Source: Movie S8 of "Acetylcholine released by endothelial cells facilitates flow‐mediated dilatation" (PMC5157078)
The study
The authors image calcium in large fields of endothelium (about 150 cells) in arteries from male Sprague-Dawley rats, cut open and pinned lumen side up, and use drugs to test how flow is turned into a calcium signal.

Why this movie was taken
It tests atropine, a muscarinic receptor inhibitor (100 nM), on one carotid artery preparation. Cells are loaded with the calcium indicator Cal-520 (shown in grey; brighter when calcium rises). Wide-field fluorescence, acquired at 10 Hz; flow in these experiments was typically 1.5 ml/min. After a title card, three recordings play one after another: control, flow started at 15 s; a second control, flow started at 20 s and atropine added at 115 s; then flow started at 20 s after 20 min in atropine. Labels and a clock in seconds are printed; the clock probably restarts for each recording. Scale bar 50 µm.

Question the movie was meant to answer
How does calcium in the endothelial cells behave during flow, without and with atropine?

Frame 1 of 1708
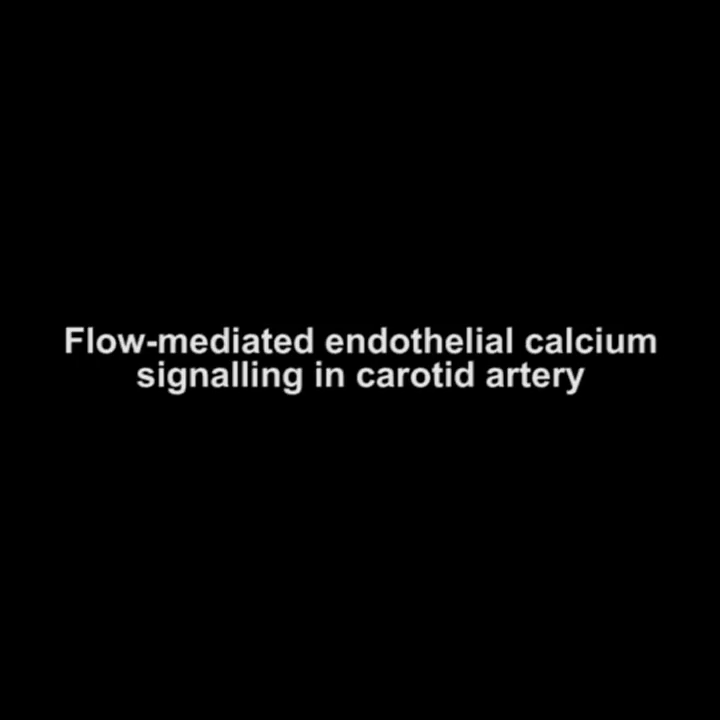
The system is the endothelium of a rat carotid artery, the single layer of flattened cells that lines the lumen and senses moving blood. Here the artery is opened and pinned flat, so flowing solution shears the cells' exposed surface. In other work, shear raises endothelial calcium through release from the endoplasmic reticulum by IP3 receptors, through entry across the plasma membrane, or both; the calcium then drives nitric oxide production and other signals that relax the underlying smooth muscle. How force becomes a calcium signal is less settled. One route is direct mechanical activation of channels or receptors; another is that flow makes the cells release a transmitter, such as acetylcholine, which acts back on their own muscarinic receptors. Those receptors couple through Gq and phospholipase C to IP3.

Atropine separates these possibilities. If muscarinic receptors carry the signal, blocking them should quiet the Cal-520 response although flow continues; if shear opens channels directly, the response should largely survive. The two control runs show whether the response repeats in the same tissue, which matters because a fading response could mimic block.

No cells are visible yet, only a title card naming flow-mediated calcium signalling in carotid artery, so their resting calcium cannot be judged.

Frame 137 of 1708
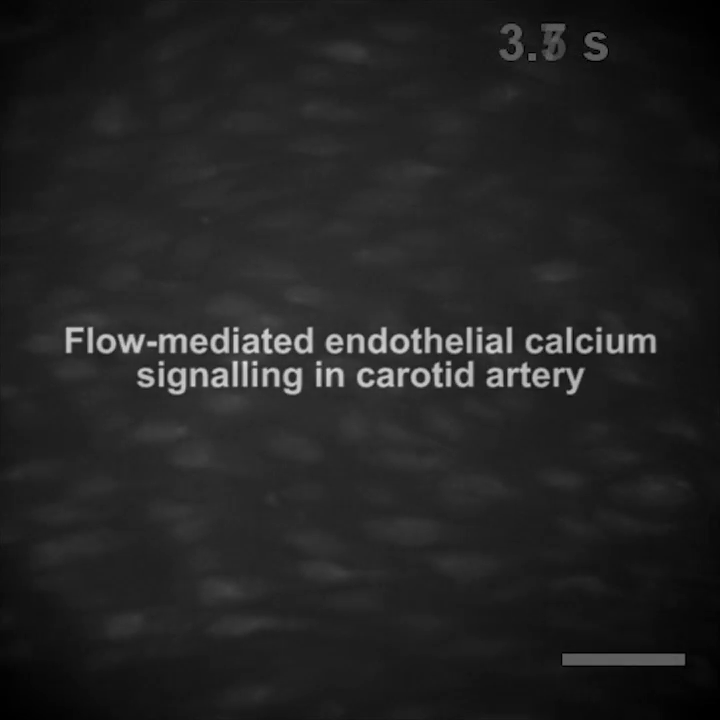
The endothelium is at rest in the first control run, about 3.5 s on the clock and well before flow starts at 15 s. Cal-520 is dim in nearly every cell, as expected when calcium pumps in the plasma membrane and endoplasmic reticulum hold cytosolic calcium low and keep the store filled for later release. The cells' appearance since the title card is a dissolve between clips, so it is not a calcium rise.

The cells are elongated and share one orientation, a shape that in other arteries follows the long axis of the vessel and reflects the flow they felt in life. A scattered minority are slightly brighter than their neighbours. They may have higher resting calcium or spontaneous activity, but uneven dye loading or cell thickness would look the same at a single moment. This quiet state, still veiled by the fading title, is the baseline against which the flow response must be judged.

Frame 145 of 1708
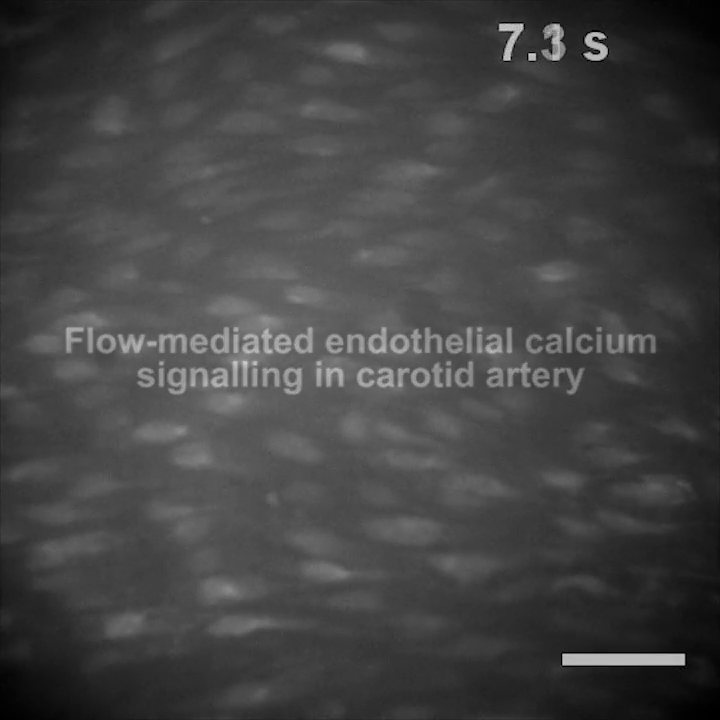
The endothelium is still at rest at about 7.3 s, before flow starts. The whole field brightens together with the scale bar as the title dissolves, so this is not a calcium rise. No cell visibly flares out of step with its neighbours, and no wave passes from cell to cell, though a small change could be lost in the fade.

The same minority of cells stays brighter than the rest over nearly 4 s. That weakens the earlier suggestion of brief spontaneous spikes and favours steady differences in dye loading, thickness or resting calcium. The signal in many cells is a short oval, roughly 20 to 30 µm long, with faint tapered ends. This is probably the thick region around the nucleus, where a wide-field view collects more Cal-520, rather than a local calcium hotspot. The cells' thin margins contribute little light, so signals there would be harder to see once flow begins.

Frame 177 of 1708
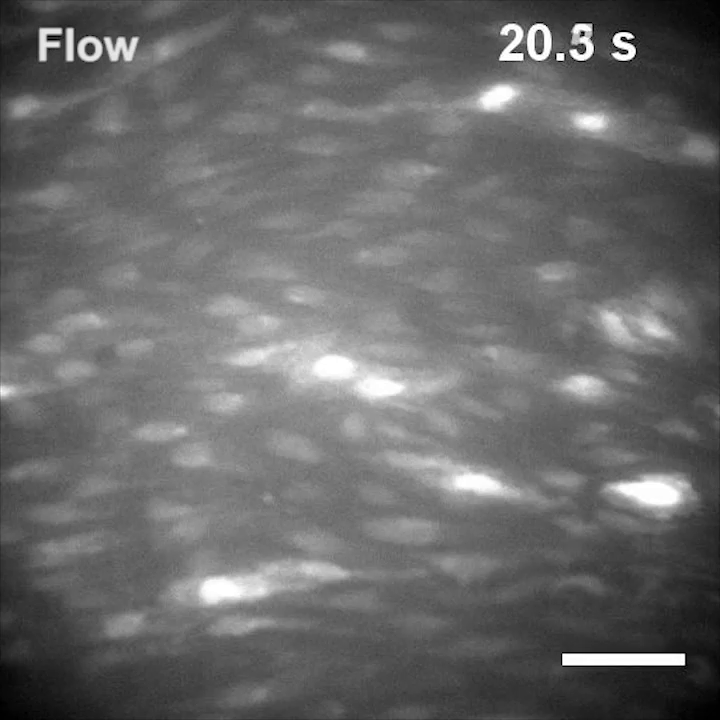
Flow has triggered the first calcium rises, in a scattered part of the endothelium. The cells stay quiet through the start of flow and are still at baseline near 18 s; the first few brighten by 19.3 s, and by 20.5 s some 20 to 30 are bright with Cal-520 while many neighbours show little or no rise of their own. The signal fills the responders' tapered ends as well as the nuclear region, so calcium has risen through much of each cell.

If shear reaches all cells similarly, this patchiness suggests that they differ in sensitivity, perhaps in receptors, channels or store content. Several cells that were brighter at rest do not respond yet, so resting brightness is a poor guide to sensitivity. The first rises appear at several separate foci and their close neighbours follow about a second later, which could reflect graded sensitivity, a locally released transmitter or spread through gap junctions.

The whole field dims by about 3% as flow begins, so flow probably reaches the tissue near 16 s. The delay of about 3 to 4 s to the first rises would suit a transmitter and IP3 cascade, but slow build-up of flow could also explain it.

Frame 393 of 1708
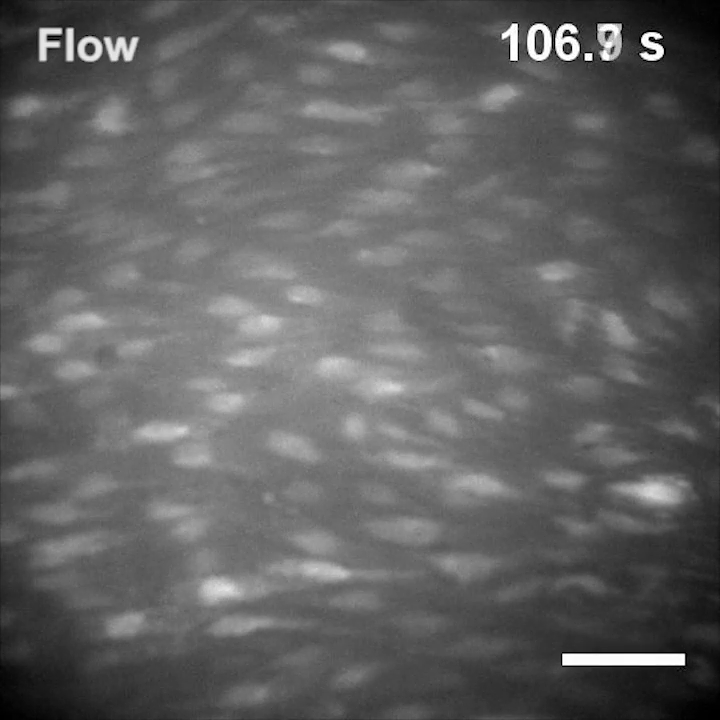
With flow continuing, the burst spreads and then settles into regular calcium oscillations. Within about 5 s of the first rises, more than half of the cells have brightened with Cal-520, so the early minority were the first responders and not the whole responding population. The most active cells then fire again and again: the central neighbouring pair, two cells near the upper edge and one near the lower edge peak roughly every 6 to 7 s, and others every 8 to 12 s. Each transient rises in one or two seconds and falls over two to four. Their amplitude declines somewhat over the first 40 s, but about 20 cells are still bright at any one moment near 107 s.

This rhythm probably reflects cycles of IP3-driven store release and pumping back, with calcium entry refilling the store, though entry pulses alone could look similar. In other rat carotid endothelium, added acetylcholine also makes most cells oscillate, asynchronously after a first wave (PMC4836367). Here the central partners peak within about a second of each other, whereas distant cells drift out of step, so any coordination is local.

The field as a whole also stays about 10 to 20% above rest, a sustained rise beneath the spikes, though light from out-of-focus cells contributes. Atropine is absent, so this is the reference for the block.

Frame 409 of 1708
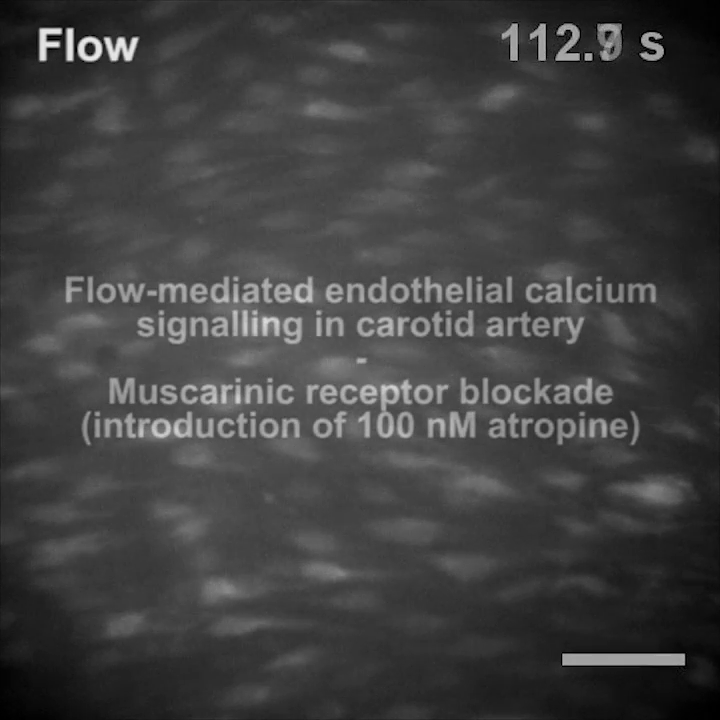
About 95 s after flow began, the endothelium is still oscillating, so the control response does not stop within this run. A cell near the lower edge of the sheet flares with Cal-520 at about 108 s as a close neighbour brightens; its previous peak was near 102 s. By 109 s the central pair and a cluster at one side have risen, and by about 110.5 s the two cells near the upper edge follow, about 6 s after their last peak. These are the next beats of established rhythms, not a fresh response. Rises take roughly a second and the cells are dimming within two or three, consistent with rapid store release followed by pumping, though brief calcium entry could also fit.

The distant cells fire at separate times, arguing against one synchronous surge. Close neighbours rise nearly together, which leaves local coupling or a shared transmitter possible. The final dimming is uniform, a dissolve to the next title, so it shows neither calcium clearance nor atropine block.

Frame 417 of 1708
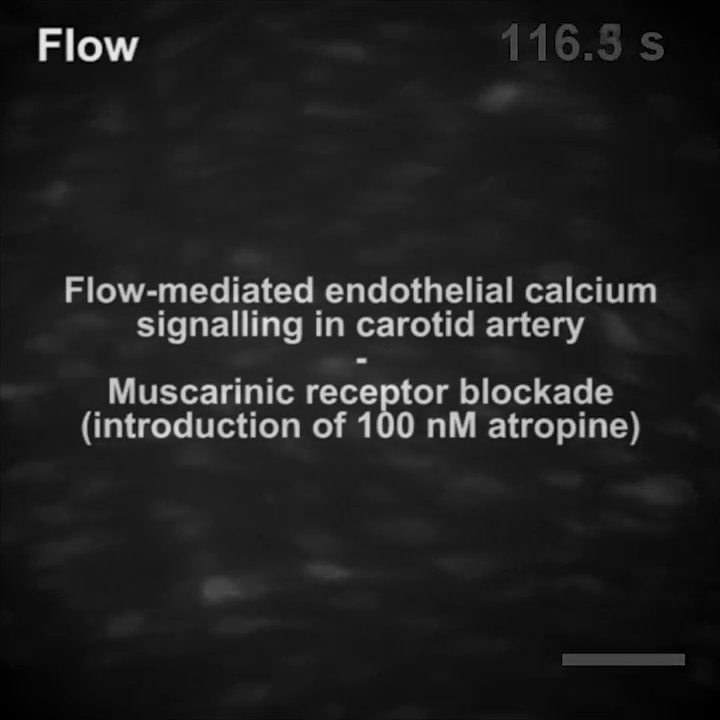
Individual endothelial cells keep their calcium rhythm under flow, about 100 s into the control run, even as the recording dissolves into the next title. Against a field that is only fading, a few cells brighten with Cal-520. One near the side of the sheet flares at about 115 s, some 7 s after its last peak, and is weaker by 116.5 s. The cell in the lower part of the sheet rises over the same period, also about 7 s after its previous peak. A cell near the upper edge, which peaked near 110.5 s and was back down by 114 s, stands out again at 116.5 s.

That return after about 6 s is this cell's usual interval, and its height is undiminished. Its store and IP3 receptors therefore recover within each cycle as well as they did earlier, with calcium entry probably helping. The responders are far apart and out of step, again favouring local triggering over a sheet-wide wave. The title announces atropine, but these cells are still in the control run, so nothing here bears on the block.

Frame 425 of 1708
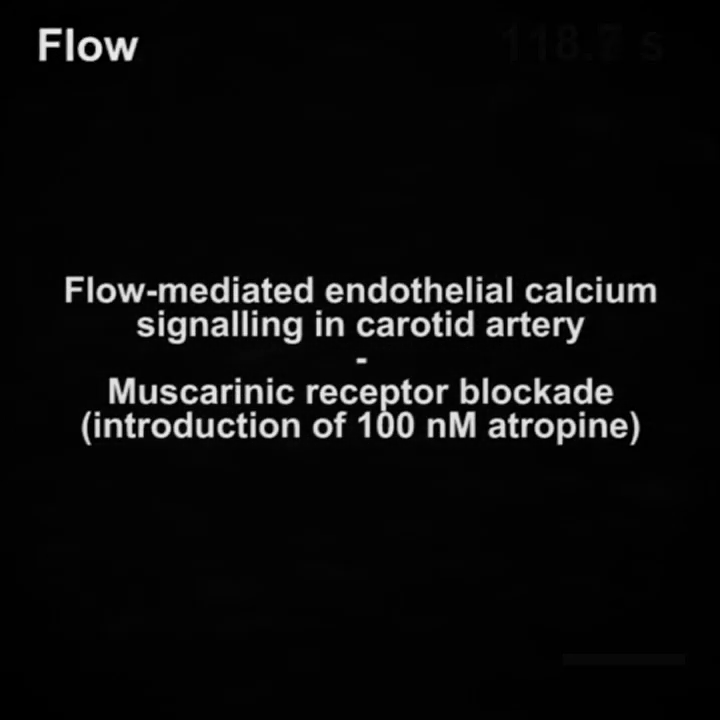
At least one more endothelial cell fires a calcium transient under flow before the control run disappears. By about 117.5 s, a cell near the upper edge of the sheet stands out in Cal-520 although everything around it is fading; a second earlier it was barely above its trough. It lies roughly 40 µm from the cell that had just fired again. These two have peaked within about a second of each other through most of the run, so this is probably their next near-joint beat. Gap junctions, a transmitter reaching both, or matched rhythms could keep them together; the lag is too short to follow a rise travelling between them.

The control response therefore persists to the end of the visible record, about 100 s after flow began, so these cells show no sign of a general shutdown of flow signalling. By 118.7 s the dissolve hides nearly all the cells, and the darkness says nothing about their calcium. Atropine's effect must be judged in the next run, against its own resting and pre-drug flow periods.

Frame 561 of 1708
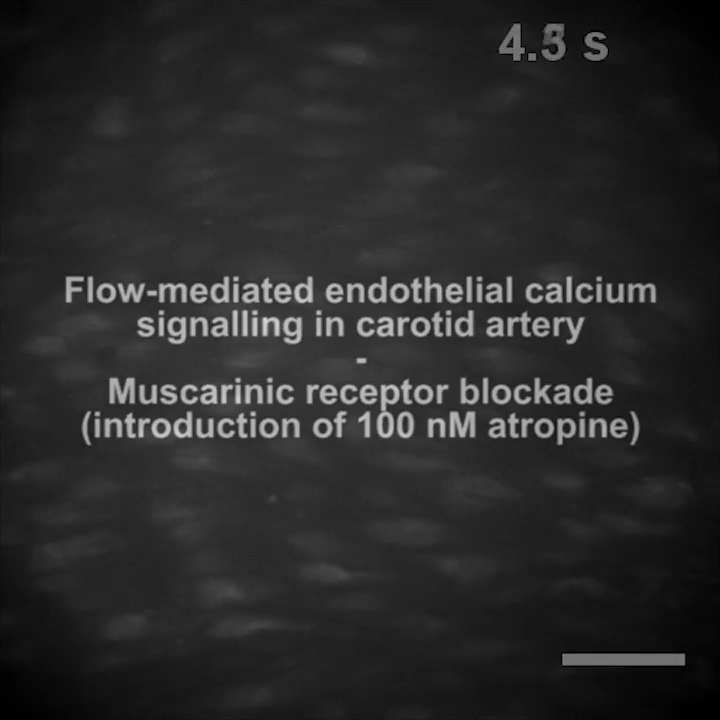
The endothelium is back at rest for the second control run, about 4.5 s on the restarted clock, with flow due at 20 s and atropine not until 115 s. Cal-520 is dim and fairly even from cell to cell, with none of the bright, fully filled cells seen under flow. If this quiet holds once the title clears, the earlier firing depended on continuing flow. Pumps would then have returned cytosolic calcium to its resting level, with stores refilled during the unrecorded gap between runs. One partly faded moment could still miss occasional spontaneous transients.

The cells remain elongated and aligned, with no obvious loss or rounding, so the sheet looks intact after its first exposure to flow. Whether it can also respond again is the next test: a second burst comparable to the first would make fatigue a less likely cause of any later loss under atropine.

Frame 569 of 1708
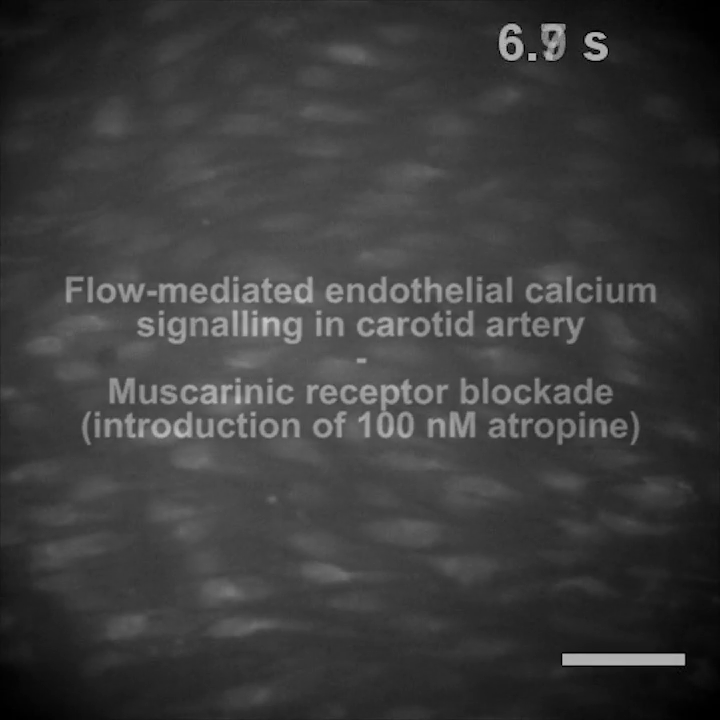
The endothelium stays at rest before flow in the second control run, from about 4.5 to 6.8 s. The sheet and scale bar brighten together as the title dissolves, so this is not a calcium rise, and no cell visibly flares or dims against its neighbours. Under flow in the first run, several cells fired within a similarly short period, so this quiet modestly supports the idea that frequent firing needs flow. Rare spontaneous transients, or small ones hidden by the fade, remain possible.

With the cells clearer, Cal-520 is less even than I described in the last note: a minority, mostly toward the lower part of the sheet, are steadily brighter. Their constancy again suggests differences in dye loading, thickness or resting calcium rather than active signalling. Atropine has not yet been added despite the title, so this baseline is drug-free.

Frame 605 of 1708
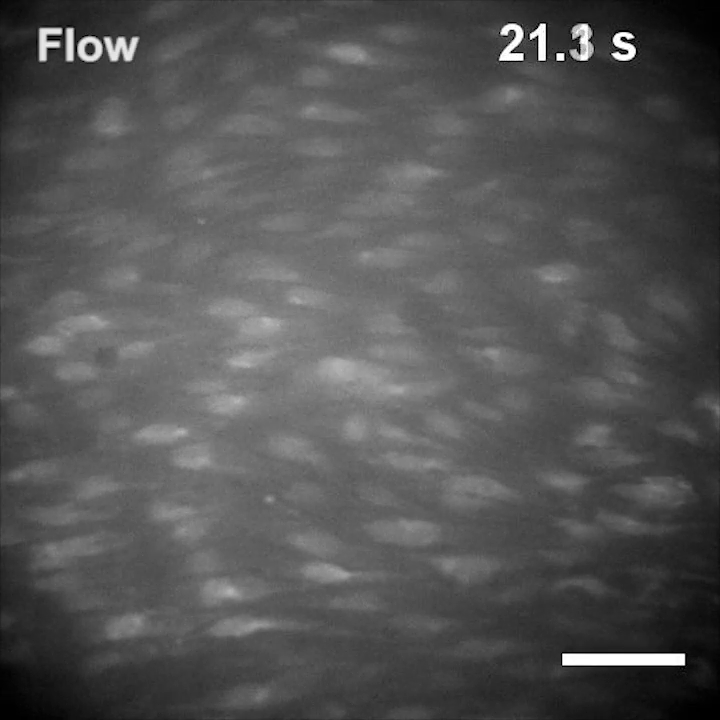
The endothelium begins responding to flow again, so its first exposure did not abolish sensitivity. The sheet stays quiet from about 9 to 19 s, with the same steadily brighter cells and no clear transients. That strengthens the case that frequent firing depends on flow. By about 21.2 s a central neighbouring pair has begun to brighten with Cal-520, and cells toward one side of the sheet are rising too. Most cells remain at baseline.

These starting foci largely match those of the first control, so the cells that lead are a stable feature of this sheet. The small dimming of the whole field that accompanies flow begins near 17.5 s here, a little before the nominal start at 20 s; counted from it, the first rises again take about 3 to 4 s, as in the first control. A delay of that length suits a transmitter, receptor and IP3 cascade but does not exclude slow build-up of flow. The pair's near-simultaneous rise could reflect coupling, a shared transmitter or similar sensitivity. Atropine is still absent, and these few early responders cannot yet show whether the full burst will match the first.

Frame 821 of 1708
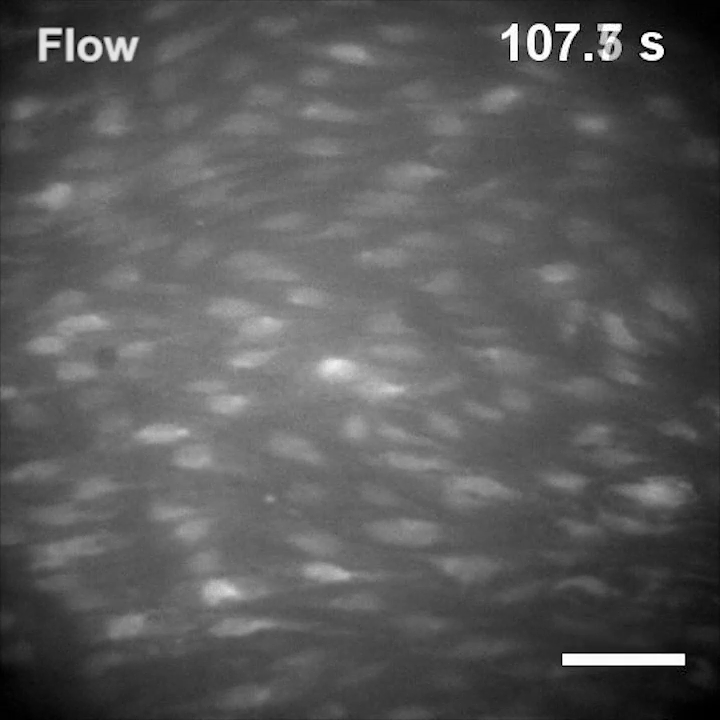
The endothelium repeats its flow response almost cell for cell, still without atropine. From about 22 to 27 s more than half of the cells brighten with Cal-520, in nearly the same order and to nearly the same height as in the first control. The sheet's pattern of sensitivity is therefore lasting, and the first exposure caused no obvious fatigue. In rat carotid, regions more sensitive to acetylcholine carry more M3 receptors (PMC4836367), a possible basis here.

Regular oscillations follow, again roughly every 6 to 7 s in the fastest cells and slower in others, with cells tending to keep the interval they had before. The central pair peaks together or about a second apart in most cycles, which favours local coupling or a shared stimulus, with each partner free to vary in height. Cells far apart keep different phases.

Oscillations shrink somewhat over the first 40 s, but some 15 to 25 cells stay bright at any moment up to 106.3 s. At about 107.5 s that number drops to about 12 and the field dims by roughly 2%. Signalling is thus beginning to fall at the very end of this period, before atropine is announced.

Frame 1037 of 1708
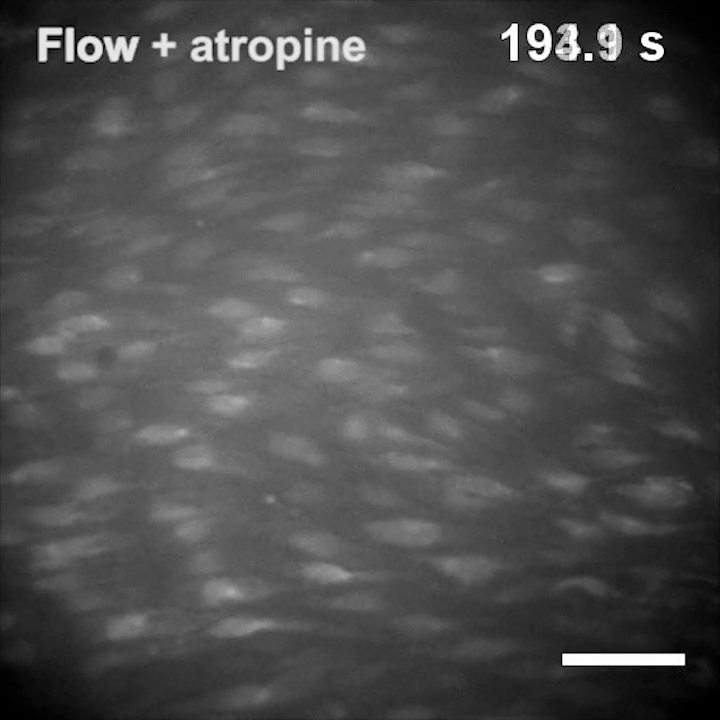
The endothelium's flow oscillations die away around the addition of atropine, although flow continues. The fall has already begun near 107.5 s; the label changes near 112 s and the nominal addition is 115 s. The upper pair, the central pair and the lower cell each give a last, reduced beat in Cal-520 at about 112 to 114 s. By about 118 s the repeat responders no longer oscillate, and their calcium then glides down over the next 20 to 30 s.

This suggests that the oscillations need continuous muscarinic receptor activation, probably by acetylcholine made locally. Losing it would stop IP3 production, so store release would cease and pumps would clear the cytosol. The early start could mean that solution reached the cells before the label, that exchanging it disturbed flow, or that activity was already failing. Simple run-down is less likely: the first control still gave full-sized transients at 110 to 117 s, and a drug-free carotid filmed elsewhere in this study fires for nearly 5 min.

The quiet is not complete. One cell toward the upper edge keeps giving small, irregular transients of about 5 to 13%, confined to part of the cell, until at least 190 s. Its release or entry machinery still works, and these small events probably need little or no muscarinic drive.

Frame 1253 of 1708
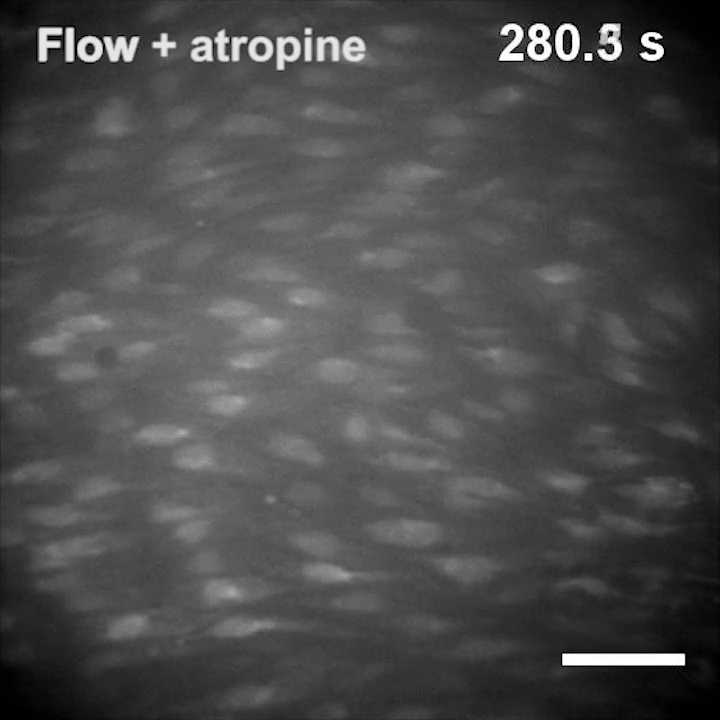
The endothelium's large oscillations stay absent under continued flow, from 193.9 to 280.5 s, now about 165 s after atropine was added. The central pair and the other repeat responders that fired in both controls stay near baseline in Cal-520, and the same minority remains steadily brighter.

Two cells still signal weakly. The one toward the upper edge gives brief transients of about 5 to 15%, confined to part of the cell, at irregular intervals of roughly 7 to 23 s. A second, toward one side, gives a few small events from about 232 s; under drug-free flow it had produced far larger oscillations. Stored or entering calcium can therefore still produce transients, so atropine seems to have removed most of the drive and not the capacity to signal. Spontaneous IP3 receptor opening, local entry or incomplete block could each explain what remains.

The length of the quiet matters. A brief disturbance of flow while the drug was added should have passed by now. Atropine competes with acetylcholine for the receptor, so any transmitter still being released does not overcome the block. Run-down is also less likely, because in a drug-free carotid filmed in this study cells keep firing this long under flow. The cells keep their shape and positions, so detachment does not explain the loss.

